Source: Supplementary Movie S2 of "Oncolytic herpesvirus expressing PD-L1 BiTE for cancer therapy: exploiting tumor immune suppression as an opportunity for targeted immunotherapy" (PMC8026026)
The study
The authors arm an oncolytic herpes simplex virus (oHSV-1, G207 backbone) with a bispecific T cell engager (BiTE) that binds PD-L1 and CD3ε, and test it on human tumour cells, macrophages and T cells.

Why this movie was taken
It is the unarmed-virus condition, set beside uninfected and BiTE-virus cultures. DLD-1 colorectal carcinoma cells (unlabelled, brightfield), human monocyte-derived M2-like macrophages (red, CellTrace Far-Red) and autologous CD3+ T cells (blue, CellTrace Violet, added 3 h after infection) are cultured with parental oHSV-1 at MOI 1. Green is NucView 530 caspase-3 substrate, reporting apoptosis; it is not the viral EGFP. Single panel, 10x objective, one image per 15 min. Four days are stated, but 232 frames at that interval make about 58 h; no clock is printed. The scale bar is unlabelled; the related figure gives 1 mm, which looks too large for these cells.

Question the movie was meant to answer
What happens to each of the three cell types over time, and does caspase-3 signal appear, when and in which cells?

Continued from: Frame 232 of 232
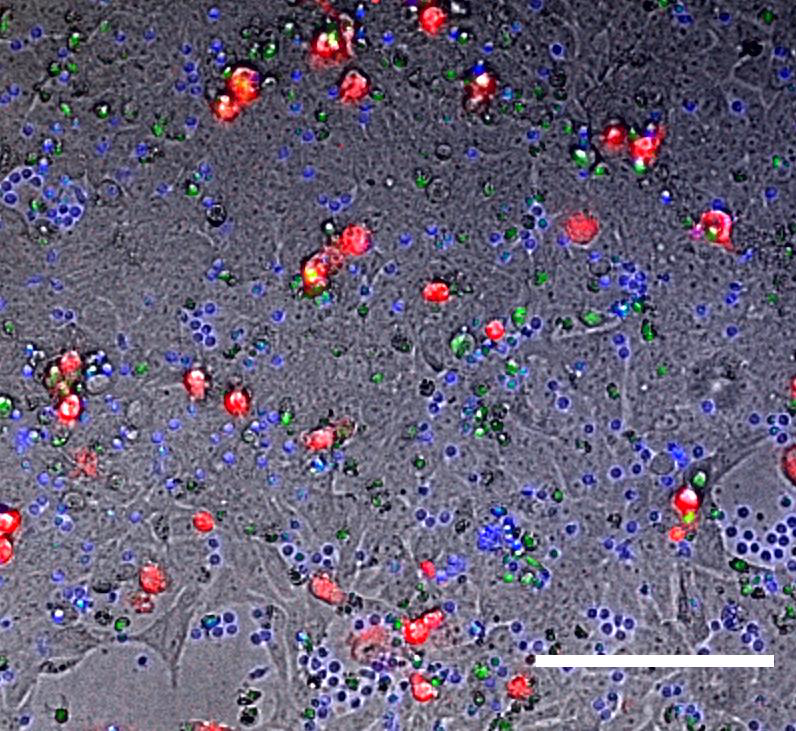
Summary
This culture lost tumour cells slowly without losing the tumour: DLD-1 cells died singly while the layer spread, T cells showed little sign of activation, and macrophages gathered debris. At the start, DLD-1 islands left open ground, macrophages were mostly broad and T cells were small and separate. The tumour cells spread over the first 7 h. Dark, shrunken bodies became more common from about 14.5 h, multiplied until about 25–29 h and then held steady, mostly without NucView. One Violet-labelled, T cell-sized body carried NucView from about 12 h to beyond 30 h. Isolated caspase-3-positive bodies became clearer by 36 h, multiplied at about 40–42 h, held steady, rose again at about 49–54 h and then levelled off.

Over the same period macrophages became more compact, and several carried NucView, briefly from about 32–35 h and repeatedly from about 39 h, probably in engulfed remains. At about 39–41.5 h they massed in the bare gap and dispersed as most T cells left it. T cells clumped and dispersed without clear enlargement or tumour attack. DLD-1 cells ended as a nearly continuous sheet covering more ground than at the start, so growth or spreading made up for the losses.

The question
The movie answers this largely. DLD-1 cells suffer scattered loss (frames 59–117) yet cover most of the field at the end (frame 232). Macrophages persist, become compact and probably engulf debris (frames 155–232). Many T cells stay small and round and some probably die; the gap's T cell sheet falls from about 175 cells to 50 (frames 132–170), by death, uptake or movement that cannot be separated.

Caspase-3 signal does appear: in one tumour-sized cell in frames 8–13, in one Violet-labelled body from about frame 49, sparsely by frames 146–155, widely from frame 170, and most abundantly after frame 210. It marks Violet-overlapping bodies, probably T cells, and larger Violet-negative bodies, probably tumour cells; signal inside macrophages is more likely cargo. Most small bodies cannot be assigned.

The companion movies give this a scale. The presumably uninfected culture shows almost no NucView throughout, about a hundredfold less late on, and half or fewer of the dark bodies at frames 60–146. In both cultures given engager-armed virus, the tumour layer breaks up and large caspase-3-positive clusters of macrophages and T cells form, which never happens here. This intermediate outcome fits the unarmed virus. Infection is therefore the likely cause of the extra death, but these are single fields matched by file order, and no viral reporter shows which dying cells were infected.

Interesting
Macrophages change from broad, faint cells to compact, strongly Far-Red ones (frames 1, 155, 232); their median projected area falls by almost half. This could reflect loss of attachment as tumour cells take the ground, or loading with debris; thickness alone would brighten rounded cells. The change is clear, its cause uncertain. Culturing macrophages with apoptotic debris alone or live DLD-1 cells alone, with a pH-sensitive cargo dye, would separate these.

DLD-1 cells border the remaining gaps with smooth, concave arcs, and T cells pool inside some of them (frame 232). The sheet may be under contractile tension and physically exclude passive lymphocytes. I am confident of the shape and only moderately of tension; laser cutting of the edge or myosin inhibition would test it.

Dark bodies appear many hours before NucView becomes common (frames 88, 170), and the first lasting NucView signal is on a Violet-labelled body, not a tumour cell. HSV triggers apoptosis early but also encodes proteins that hold it back (PMC3185536), so delayed apoptosis, caspase-independent death or late substrate uptake could explain this. Confidence is low, because individual tumour bodies were not tracked throughout. A membrane-integrity dye, a viral reporter and a caspase inhibitor would help.

